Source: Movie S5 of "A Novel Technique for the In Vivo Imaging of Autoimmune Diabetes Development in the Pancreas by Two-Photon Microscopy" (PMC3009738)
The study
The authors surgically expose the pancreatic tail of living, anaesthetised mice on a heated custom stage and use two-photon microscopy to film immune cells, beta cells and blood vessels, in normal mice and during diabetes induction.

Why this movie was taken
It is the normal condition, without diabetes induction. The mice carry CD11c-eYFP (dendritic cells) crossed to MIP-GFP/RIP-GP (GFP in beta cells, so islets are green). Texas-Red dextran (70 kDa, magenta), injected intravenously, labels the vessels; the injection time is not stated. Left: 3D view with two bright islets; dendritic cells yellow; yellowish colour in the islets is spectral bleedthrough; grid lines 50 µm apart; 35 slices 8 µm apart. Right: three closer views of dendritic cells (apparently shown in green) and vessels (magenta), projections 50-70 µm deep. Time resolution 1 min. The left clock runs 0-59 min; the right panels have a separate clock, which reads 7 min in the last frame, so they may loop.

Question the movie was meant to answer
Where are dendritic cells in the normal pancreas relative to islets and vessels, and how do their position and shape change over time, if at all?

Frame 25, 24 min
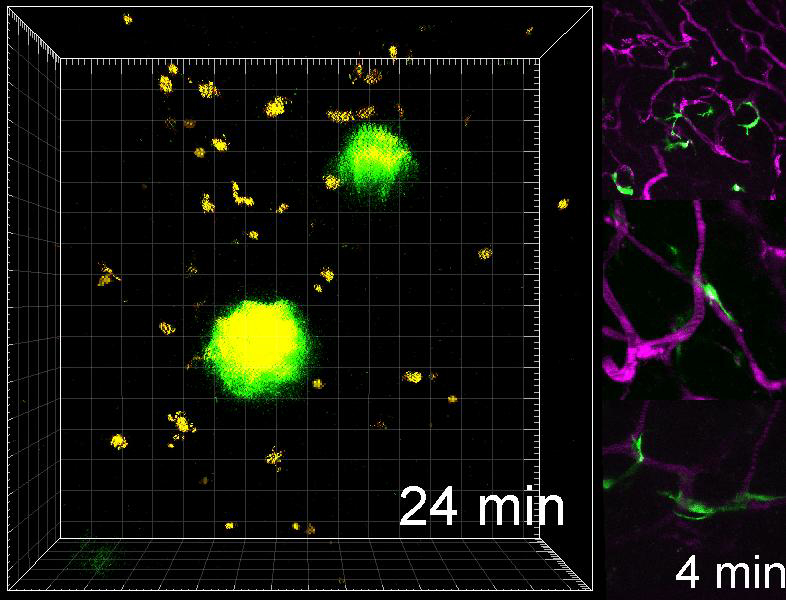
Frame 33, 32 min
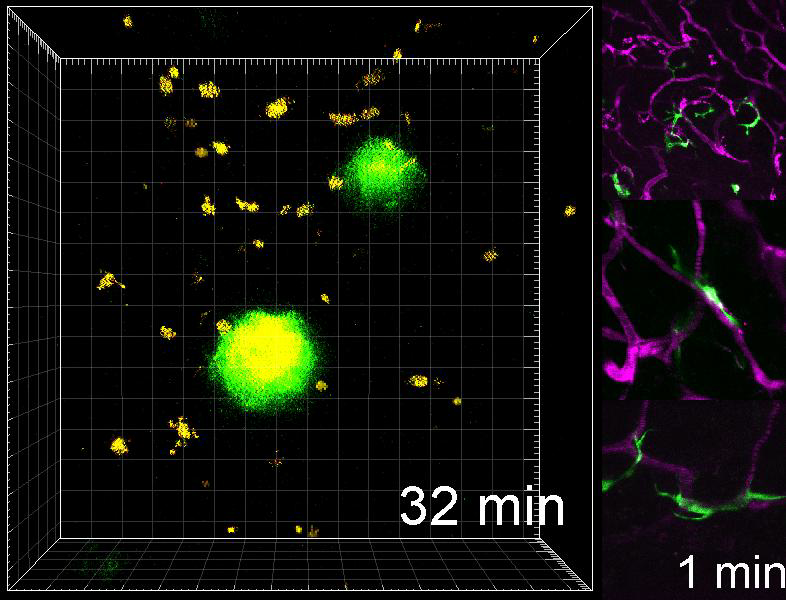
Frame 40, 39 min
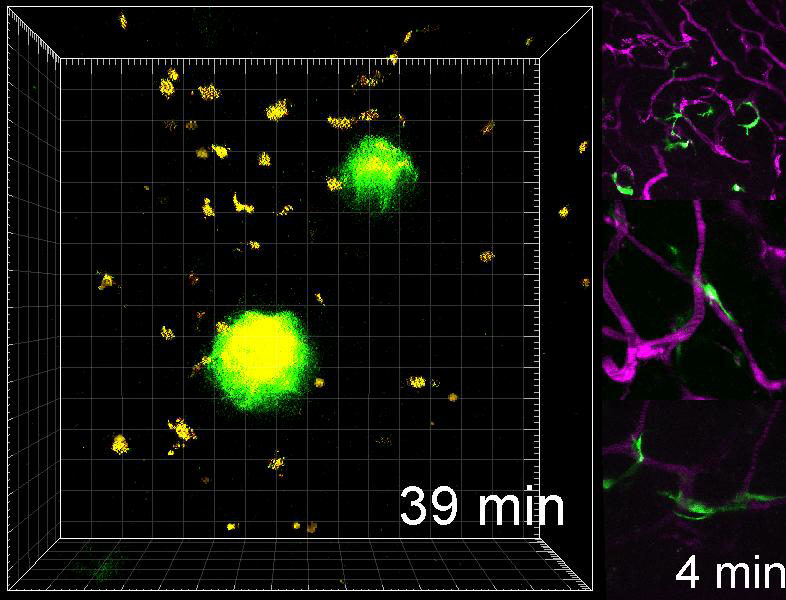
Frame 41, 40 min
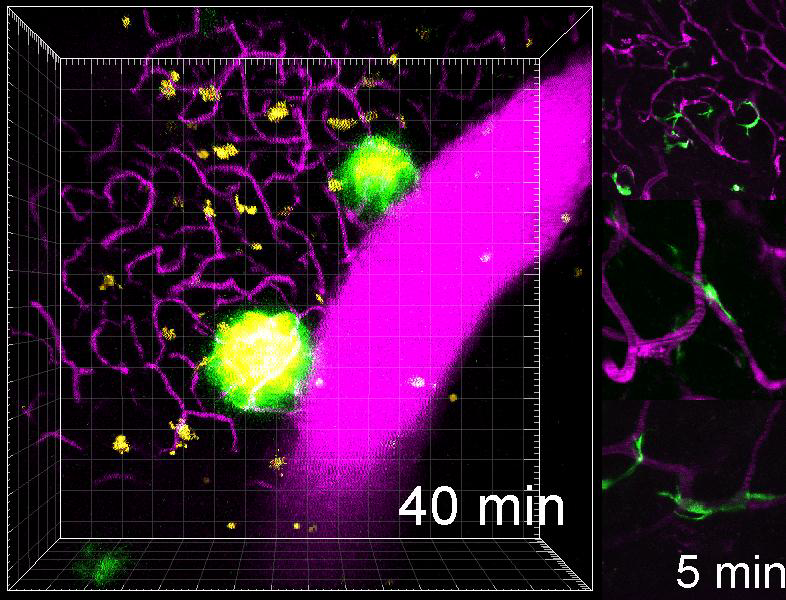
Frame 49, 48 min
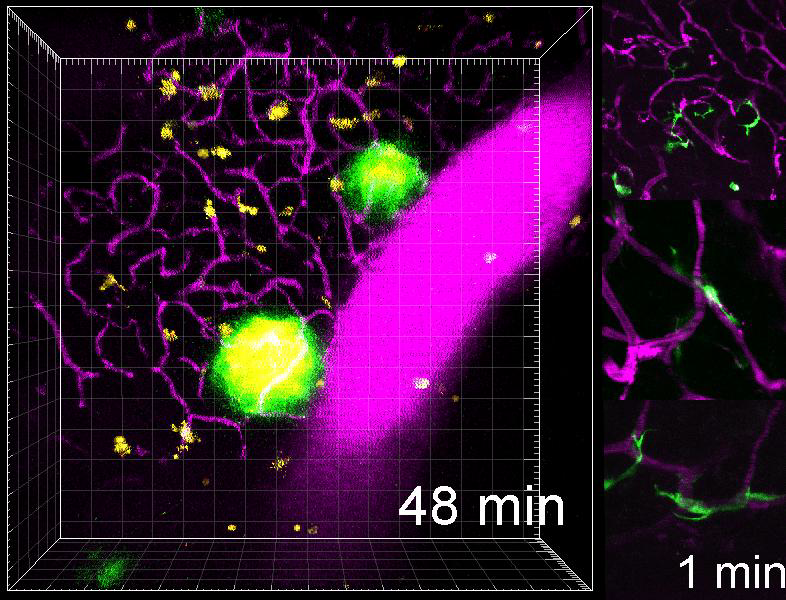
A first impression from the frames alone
One CD11c-eYFP cell runs several times faster than resting tissue dendritic cells usually do, in bouts separated by pauses. Seen: one compact or rod-shaped eYFP body covers roughly 120 µm between 24 and 32 min and about 165 µm between 32 and 39 min, while small neighbours stay put. It slows near a capillary by 48 min and then moves again. Known: dermal dendritic cells in resting mouse skin average about 4 µm/min (PMC2583051). Inference: CD11c-eYFP may mark a rare amoeboid population here, such as monocyte-derived cells, or a dendritic cell in a transit state. The unlabelled channel may also hold the boundaries it follows. Identity from minute to minute is an inference, because one track could join two cells.

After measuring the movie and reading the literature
A few dendritic-marker cells run through normal pancreas
In one living, healthy mouse pancreas where most cells carrying a dendritic-cell marker stay put, one crawls at about 14-19 micrometres a minute for over half an hour and two others make short runs, extreme examples of a fast minority the authors had already plotted.

First, what limits the claim. I initially found only one fast cell because my linker could not follow large steps. A better search found two more short runners in this movie and slower ones in the inflamed Movie S6. So the event is neither unique nor confined to normal tissue. No raw stacks or identity markers are available, and all counts come from one normal field.

The reader's long track is real. Most of the 22-30 yellow bodies segmented per frame hardly move. One leaves the edge of the larger islet at about frame 24, goes to the smaller islet, brushes a stationary cell, turns away, passes a stationary pair and continues to the upper left until frame 60. Corrected by local neighbours it averaged 15-19 µm/min, or 14-17 without the uncertain steps at frames 40-43, and never dropped below 3 µm/min. It ran fastest at frames 33-40, at 20-24 µm/min, and wobbled slowly at 48-54 without stopping. Stationary cells shifted about 1 px per frame.

Two other bodies appear at the upper right at frames 51-55, moving at about 19-23 and 14-17 µm/min towards each other beside the large vein in projection. In S6, two cells ran for several minutes at about 10-11 µm/min.

Before the long run, a thin ribbon beside the larger islet gathered into a compact body (frames 2-21), and the runner left at 25 with a small stationary body left behind. That ribbon and runner are one cell is inference.

Two rivals remain. The track could join two cells at its contacts, though its separate stretches are fast on their own. It could be a monocyte crawling in a vessel, reported at about 9-10 µm/min elsewhere; yet the path is no closer to vessels than shifted copies and its late part lies away from visible vessels. Depth is unseen, so this is weakened, not excluded. Whether these are dendritic cells, monocyte-derived cells or other eYFP+ leukocytes is untested, as is why they run.

The source paper calls the cells 'predominantly' slow but its Figure 4C plots outliers up to about 12.3 µm/min and 4D a few cells that almost never arrest. The nearest other paper, on resting skin, gives an average of 3.7 µm/min. What is left as new is the description of one sustained run, slightly above the plotted maximum, in a 2D measurement.

Verdict: genuine movement, an ordinary minority behaviour that the authors had plotted without comment. A vivid example, not a new phenomenon.

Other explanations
1. Two or more cells joined into one track (about 12%). For: contacts at 35 and 41-43, and a possible time gap at dextran appearance; the discovery of other runners makes a swap less implausible. Against: the same number of stationary cells before and after; stretches 24-34, 36-40 and 44-60 each contain fast movement by themselves.
2. Intravascular crawling such as a patrolling monocyte (about 10%). For: reported about 9-10 µm/min in healthy lung and kidney; frames 28-32 run beside a capillary and the early ribbon lies by a capillary or vein edge. Against: mean distance to vessels at frames 28-40 is 4.0 px against 4.2 for shifted copies (44% as close or closer); frames 48-55 lie 12-16 px from visible vessels. A lymphatic or unseen vessel is not excluded.
3. Several cells crossing the imaged depth in turn (about 2%). Against: 35 planes are projected together and the body is continuous.
4. Drift, breathing or depth shift (about 1%). Against: correction by local neighbours leaves 15-19 µm/min. For the two short runners this is less secure, as the scene shifts at 55-57, after most of their movement.

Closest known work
Nearest: PMC3009738 (source, opened): same cells, same setting, fast outliers to about 12.3 µm/min plotted. Left as new: only the description of one sustained run (over 35 min, 276 px net) and of two short runs.
PMC2583051 (opened): CD11c-YFP dermal dendritic cells crawl in resting skin at 3.7±0.3 µm/min with a polarised shape. Same: spontaneous interstitial crawling. Differs: several-fold slower on average, other tissue.
PMC8485030 (opened): patrolling monocytes about 9-10 µm/min in healthy lung and kidney; intravascular.
PMC4872227 (opened): CD11c-EYFP bodies immobile in glioblastoma at day 21, amoeboid LysM-EGFP cells 157 µm/h.
PMC5865173 (opened): amoeboid EGFP+ cells highly motile in EAE.
PMC5938291, PMC6365440, PMC6492104 (opened by keyword): islet macrophages, CD11c+ cells in islets, intestinal dendritic cells; no comparable speed in the passages returned.
PMC5821889: abstract only.

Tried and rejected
'Only one fast cell': rejected. A 10 px linker suggested it, but a search able to follow faster bodies found two more in S5. 'No runner in S6': from a check, also withdrawn. Drift: rejected. Repeated frames: none among consecutive frames of S5. Vessel-guided route: no association in a projected shift test with few points. Matching to Fig 4B: different field. A right-panel S6 'run': linking error across a loop cut. Other flagged chains, at the right edge in frames 8-13 and near (410,40) in frames 38-41, were not counted as runners: the first mixes two bodies and the second was not examined separately. Tests needed but not possible here: raw z-stacks, sub-minute sampling, identity markers, a second normal mouse.

